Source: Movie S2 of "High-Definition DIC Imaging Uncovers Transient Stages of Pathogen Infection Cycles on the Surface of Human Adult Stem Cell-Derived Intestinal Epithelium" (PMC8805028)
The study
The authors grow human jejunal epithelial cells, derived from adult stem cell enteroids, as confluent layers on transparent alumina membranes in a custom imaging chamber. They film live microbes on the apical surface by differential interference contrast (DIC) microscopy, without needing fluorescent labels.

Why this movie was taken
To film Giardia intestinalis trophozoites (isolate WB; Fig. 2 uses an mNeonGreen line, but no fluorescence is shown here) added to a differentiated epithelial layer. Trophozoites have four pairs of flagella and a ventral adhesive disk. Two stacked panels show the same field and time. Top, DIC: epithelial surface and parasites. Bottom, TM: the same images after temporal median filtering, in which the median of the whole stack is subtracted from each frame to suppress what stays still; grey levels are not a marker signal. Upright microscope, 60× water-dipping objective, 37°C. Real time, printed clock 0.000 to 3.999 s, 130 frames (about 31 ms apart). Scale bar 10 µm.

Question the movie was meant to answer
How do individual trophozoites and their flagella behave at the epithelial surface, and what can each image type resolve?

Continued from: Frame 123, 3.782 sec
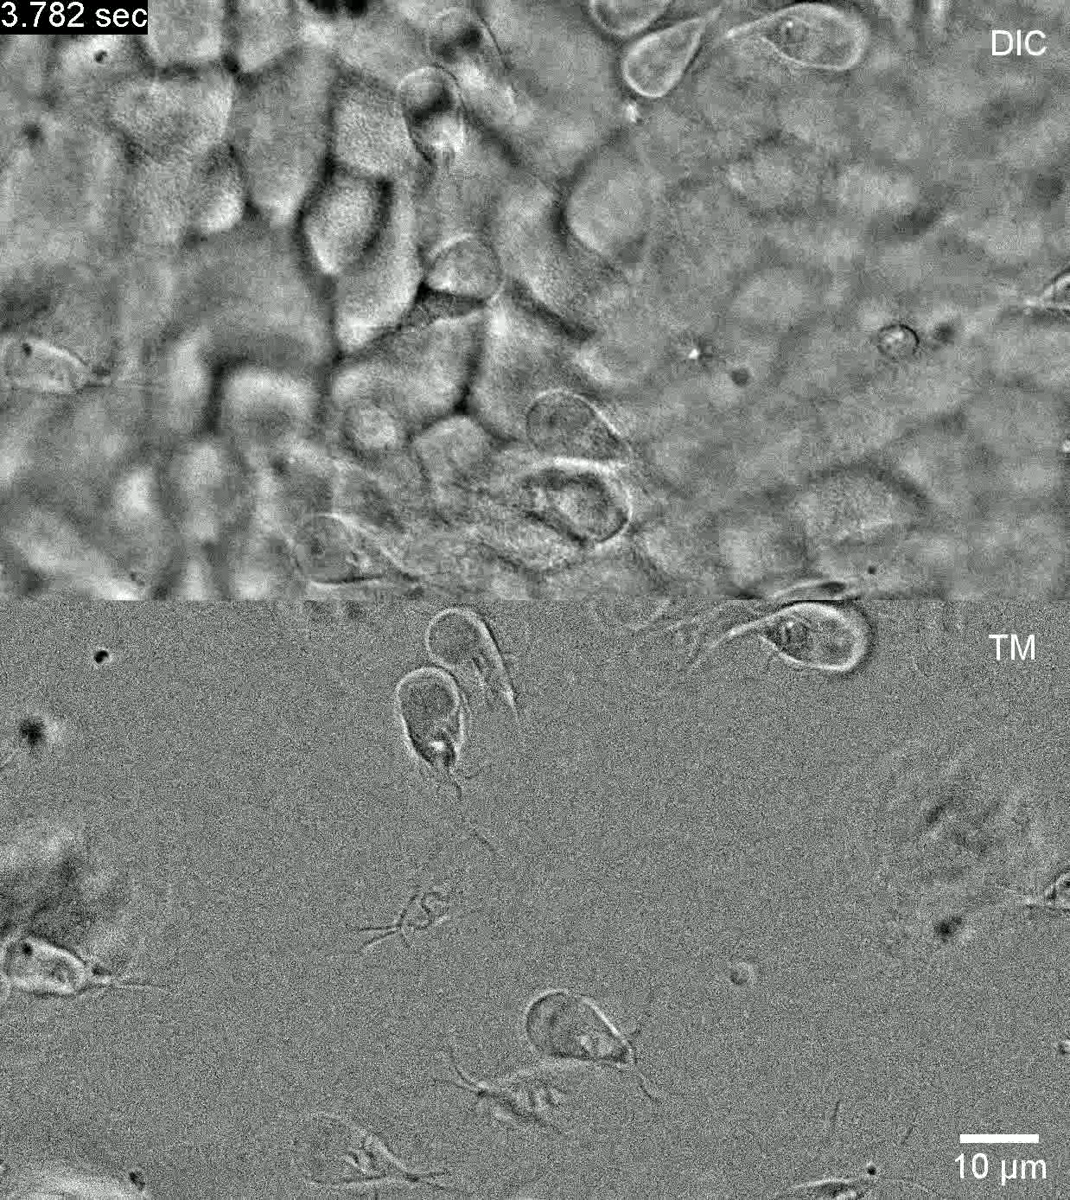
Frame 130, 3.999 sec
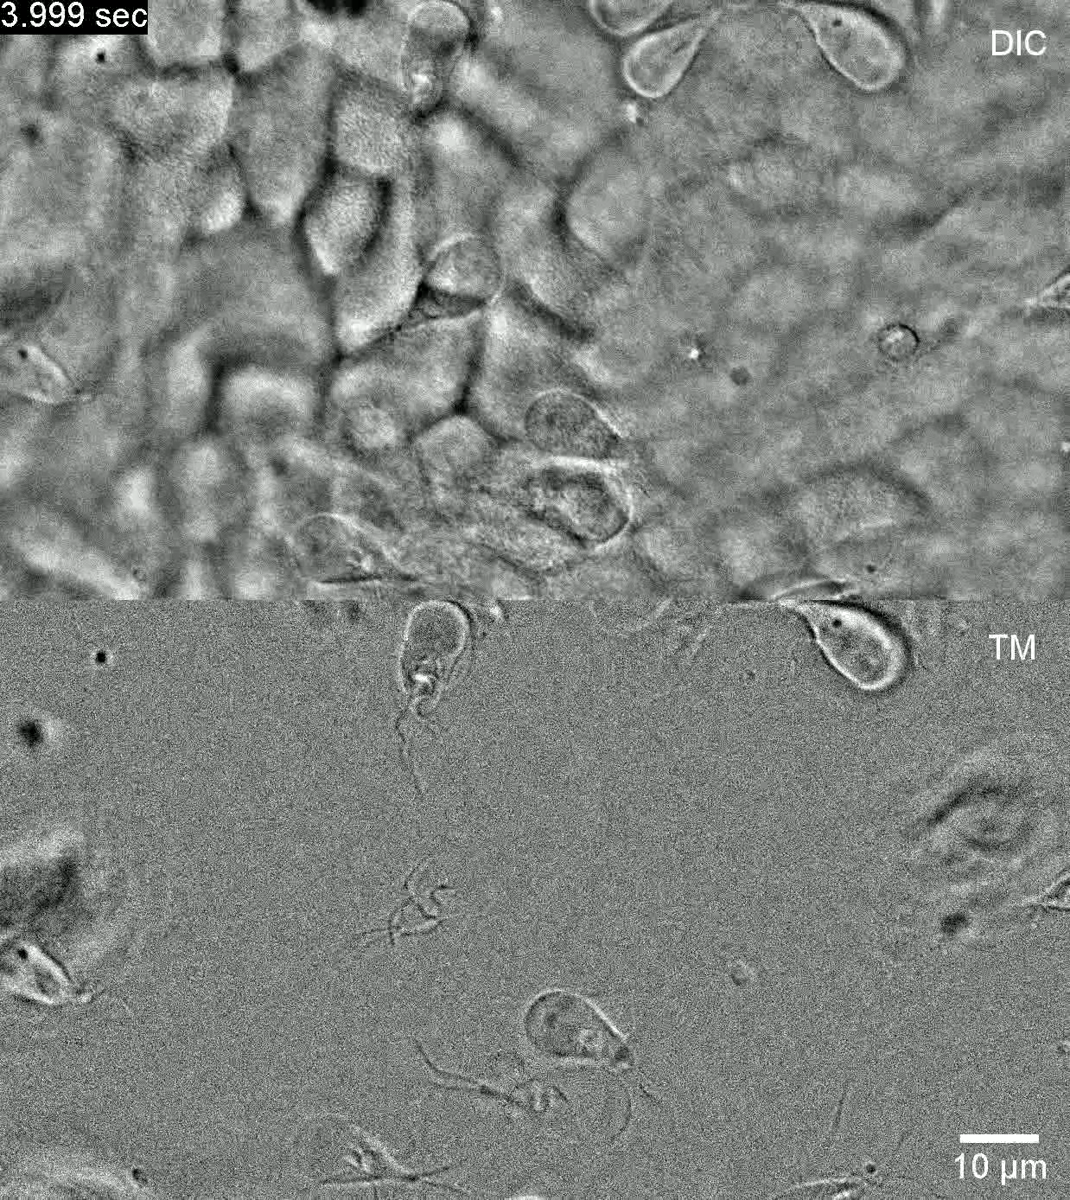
The pair at the mosaic's upper edge ends its contact without any lasting association. The overtaking trophozoite slides obliquely along its neighbour's broad end and swims out of view first. The neighbour, already under way, covers about 8 µm broad end first at a nearly constant 39 µm/s, its long flagellum trailing, so renewed flagellar drive rather than the passing contact keeps it moving. The swimmer over the flatter epithelium recovers to 20–30 µm/s while turning another 30°, and its internal structures blur as its rim brightens, fitting a roll or change of height.

The attached cell keeps its place to the end with its flagella still rearranging, so beating and travel stayed uncoupled for four seconds, most simply through disk grip, though the disk itself is never resolved. The trophozoite that stopped beside the upper-edge parasite is also still holding there. The epithelial mosaic shows no visible disruption, but four seconds is too short to judge damage.

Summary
Giardia trophozoites hold onto the apical epithelium, probably by the ventral disk, or swim with their flagella; over four seconds individuals keep switching between travelling, pausing and pivoting. Swimmers move broad end first, mostly at 10–30 µm/s with bursts near 40–50 µm/s (about 0.7, 2.5 and 3.4–3.9 s), and turn at both high and low speed. One central parasite stays put from 0.000 to 3.999 s while its flagella beat steadily at about 7 Hz. Another swims in at the upper edge at about 0.84 s, stops by 1.3 s and holds to the end. The upper-edge parasite swings its tail around a fixed broad end, whereas two lower parasites creep a few micrometres broad end first, the lowest stopping by about 2.5 s. Trophozoites also meet without lasting association: two trailing flagella overlap and separate by 1.43 s, and a head-on encounter from 2.17 s carries one cell backward until 2.85 s, after which it swims forward and later overtakes the same partner. The epithelial mosaic shows no visible disruption, though the time is too short to judge damage.

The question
The movie answers partly. Trophozoite behaviour is clear: individuals swim, turn, pause or hold position, and flagella move whether or not the body travels (0.000, 1.085, 1.612, 2.976 and 3.999 s). DIC keeps both partners in view, showing where parasites lie on the epithelial mosaic and that held bodies remain present, but epithelial texture hides many flagella. Median subtraction reveals thin flagella and moving bodies, yet erases bodies that hold position; at 1.085 and 3.999 s the central cell is little more than flagella. At 31 ms per frame the held cell's 7 Hz beat spans four to five frames, so its rhythm is followed but its waveform only coarsely, and beats above about 16 Hz would be misread. Neither image type resolves disk contact, height above the surface or every flagellar pair.

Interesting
1. The held parasite's flagella keep one rhythm, near 7.4 Hz in both halves of the film; a held neighbour beats at a similar rate. Published ventral flagella beat at 9 Hz (PMC3150270), so these may be that pair. Other work finds beating is needed to begin attachment but not to maintain it (PMC3150270, PMC8986099), so what it does here, perhaps stirring fluid, is a guess. Tracer beads could map the flow.

2. Grip may be graded. One parasite pivots on a fixed broad end, others creep while swinging their tails, and one was carried about 4 µm tail-first, then swam forward again. Skimming before firm attachment is described in other work (PMC8986099). I am moderately confident of weak attachment in the displaced cell; fluid coupling could also move it. A labelled disk imaged in depth, with controlled shear or micropipette pushing, could measure contact and strength.

3. Trailing, probably caudal, flagella stay almost straight during the fastest burst of one swimmer (about 3.5 s), so other flagella probably supply thrust. Confidence is low to moderate, because sampling may miss fast beats. Imaging at several hundred frames per second with labelled flagellar pairs could test this.

